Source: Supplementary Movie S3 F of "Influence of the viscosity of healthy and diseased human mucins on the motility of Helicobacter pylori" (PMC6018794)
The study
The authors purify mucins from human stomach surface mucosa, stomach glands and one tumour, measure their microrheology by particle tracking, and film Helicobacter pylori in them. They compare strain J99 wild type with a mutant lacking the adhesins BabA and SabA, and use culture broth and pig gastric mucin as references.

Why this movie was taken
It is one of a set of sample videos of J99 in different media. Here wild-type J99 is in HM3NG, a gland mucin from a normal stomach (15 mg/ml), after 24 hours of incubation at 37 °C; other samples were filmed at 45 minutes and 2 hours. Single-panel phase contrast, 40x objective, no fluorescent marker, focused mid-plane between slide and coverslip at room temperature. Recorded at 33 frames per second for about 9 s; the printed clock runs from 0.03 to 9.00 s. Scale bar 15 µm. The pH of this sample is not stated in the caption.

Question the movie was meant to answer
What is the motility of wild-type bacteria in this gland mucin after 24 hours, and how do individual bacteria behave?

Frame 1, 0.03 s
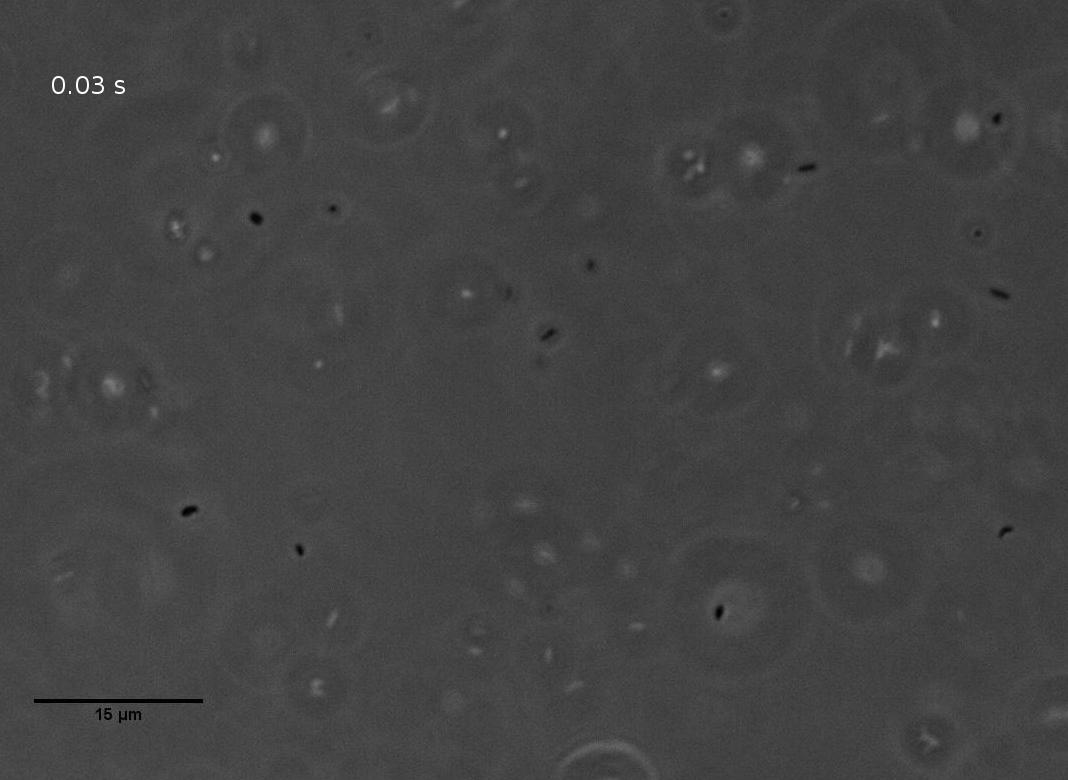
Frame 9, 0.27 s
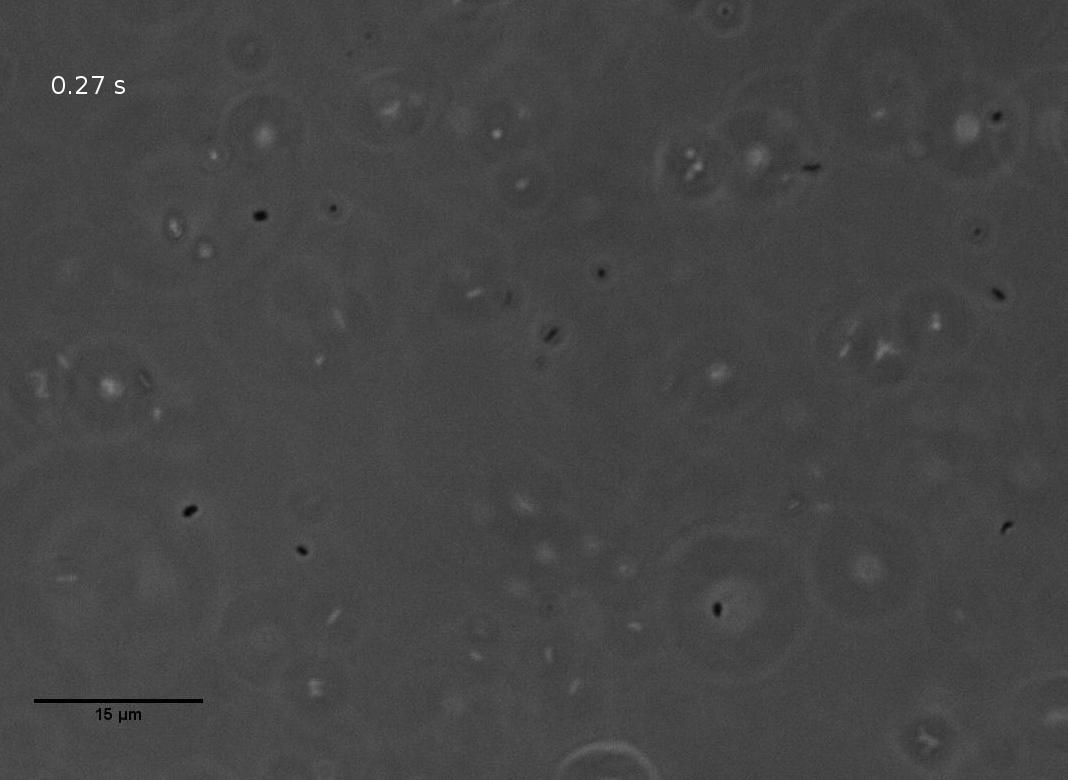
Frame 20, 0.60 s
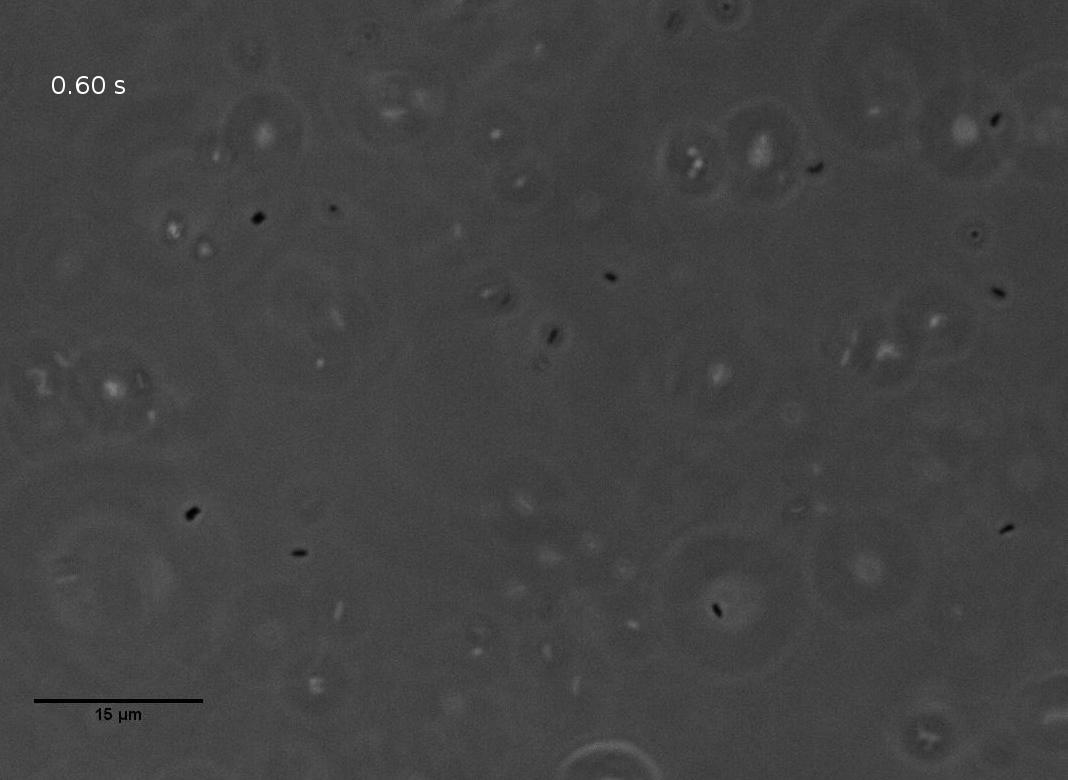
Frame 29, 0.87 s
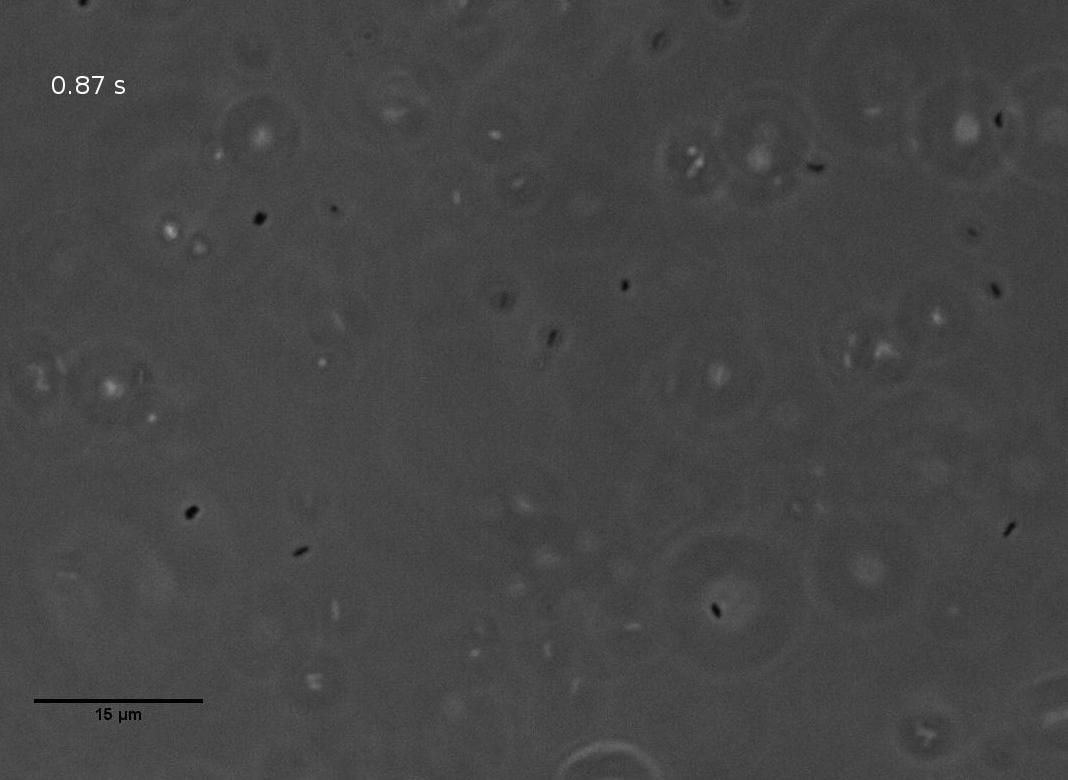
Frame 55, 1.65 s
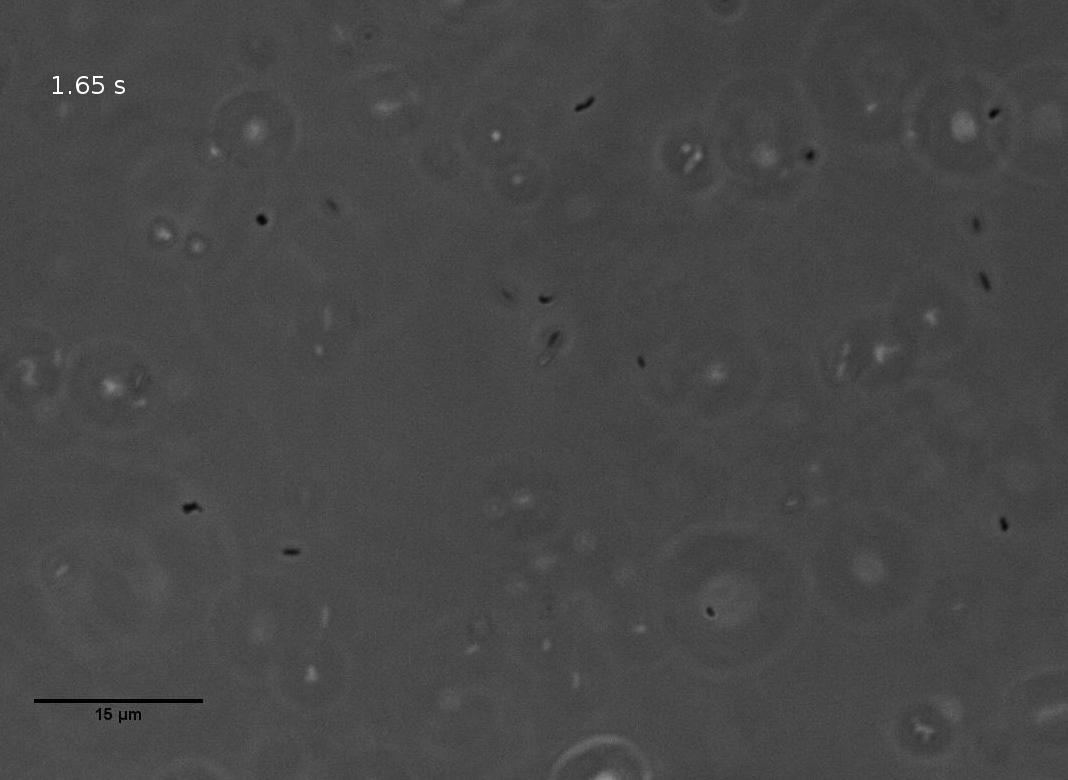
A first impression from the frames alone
A three-lobed clump first changes shape in place, then sets off at about 2 µm/s around the large ringed cell. The clump stays within about half a micrometre until about 5.94 s, yet its outline changes from three spots to a bent chain (about 4.0-5.6 s), then to two spots, then back to three. From about 6 s it moves roughly 6 µm in 3 s, passing below the large ringed cell, which itself shifts much less. Onset after a long stationary period is not expected of diffusion by a body larger than one cell. It may be a member switching on its flagella and towing the rest, or the clump may have been held and then released. The earlier outline changes may be tumbling in depth or flexible joints between cells. Pale swimmers cross just above the ringed cell at about 6.2-6.4 s, close to the onset, so a push from a passing cell is an alternative start, but it would not explain continued travel to 9 s.

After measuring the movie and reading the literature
Small joined bacterial cluster abruptly starts travelling
In one movie, one tiny cluster of probably two or three joined stomach bacteria hardly moves for six seconds and then abruptly travels while appearing to roll about its path, most likely driven by its own flagella, although the cause was not tested.

What could not be tested comes first: no flagella are visible, nothing is labelled, and roll was not measured before the start. The cause of the motion is inference, from one event.

The observation itself holds. A three-lobed pale body stays within about 0.8 µm of its mean position for six seconds, then travels 5.5 µm in 2.9 s. The start is abrupt, at about 5.9 s by eye and 6.1 s by a change-point fit. Displacement grows slower than diffusion before it (exponent 0.70) and nearly ballistically after it (1.68). It is 1 of 27 pale bodies tracked; the other 26 moved at most 1.8 µm in that interval, so broad flow or stage drift does not explain it. Flow limited to its own depth is not fully excluded.

After the start the lobes can be modelled as one rigid body turning in depth, rolling about 7.4 rad in one sense around an axis 11-12° from its path. That is what a body driven by rotating flagella should do. Against it, two rigid fits disagree on arm length (1.6-1.7 against about 2.6 µm), the margin over time-shifted nulls is modest, and modelled roll is slow for the first half second of travel. Flexing before the start is mostly untested.

I infer self-propulsion of a small joined unit at about 75%. A motor starting and release from a hold both remain; restricted motion beforehand favours a hold somewhat. Passing pale swimmers appear at 6.03-6.30 s, after the turn by eye but bracketing the fitted change point, so timing alone does not exclude a push; three seconds of continued travel speaks against it. Whether this is three cells or a bent dividing pair is open, and "towing" is not shown.

Distances use the printed bar. Cells measure 1.43 µm by it against the paper's 3.3 µm, so speeds may be understated by up to about 1.8-fold.

The paper pools single trajectories and describes no such clump; Fig S5 was read as a caption only. In 0 of 5 other movies did I find a clear equivalent, though that test was weak. Caulobacter rosettes are known to be driven by as few as one motor, with rotation and pauses, and Salmonella division doublets swim. What is left as new is one probable case in H. pylori. Labelled flagella and a count of pause-and-go doublets at known depth would decide it.

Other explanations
1. Release from a hold while motors already ran (about 40% as the onset mechanism within self-propulsion; motor start or direction change about 60%). For: exponent 0.70 with MSD flattening near 0.2-0.3 µm²; apparent D before onset about 0.04 µm²/s from the 0.99 s MSD, below my passive estimate of about 0.12; outline orientation changes from about 5.1 s, before travel. Against: no tether seen.
2. A bent pair or cell about to divide that pauses and swims, not a clump of separate cells (about 40%; compatible with self-propulsion): lobes B and C look like one cell-length rod joined to A. Not tested.
3. Push by swimmers (about 7%): the pale cells appear at frames 201-210, 6.03-6.30 s, after the y trace turned by eye; the dark cell above was departing. The fitted change point, 6.09 s, falls inside that window, so timing alone does not exclude it. A push would not sustain 3 s of travel.
4. Flow confined to its depth, or drift (about 10%): lateral neighbours stayed within 1.8 µm, but exact depth matching was not done.
5. Diffusion alone (under 3%): a check and estimate above.
6. Flexible joints: untested for most of the time before onset; less needed after it.
7. Splice or tracking artefact (under 2%): frame differences normal, steps 0.34 µm or less.

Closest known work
Nearest opened: PMC7568532 (abstract, introduction, start of results). Caulobacter rosettes, tens of cells, 5-10 µm, driven by as few as one motor at 3.6 ± 2.3 µm/s, with 3-D rotation and long pauses. Same: joined cluster self-propelled, slower than single cells, rotating, pausing. Different: species, size, holdfast joining, near a wall.
PMC9325389 (opened, keyword passages): motile Salmonella division doublets swim straighter than singlets. Different: species, surface; no onset or roll in the passages read.
PMC7616083 (not opened, abstract): choanoflagellate colonies swim helically by summed flagella; eukaryote.
PMC10058440 (not opened, abstract): review of Helicobacter swimming.
Left as new: only the species, the gland mucin and the abrupt start, in one event. My searches returned no H. pylori swimming cluster, which is a limited search of titles and abstracts.

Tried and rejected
First neighbour tracking used some y positions about 33 px too low; repeated with automatically found bodies (a check returned nothing). Fixed-threshold tracking failed on faint neighbours. Intensity-moment orientation was not used for rates because lobes fade and merge; the turn of about 250° at 5.1-6.0 s is suggestive only. Lobe linking between frames 73 and 209 was not trusted, so flexing there is untested; in frames 1-72 bond angles spanned 27-60° in 2.2 s. Brownian estimates are hand calculations. Movies B and D were not opened. No call remained for further tests at this revision.

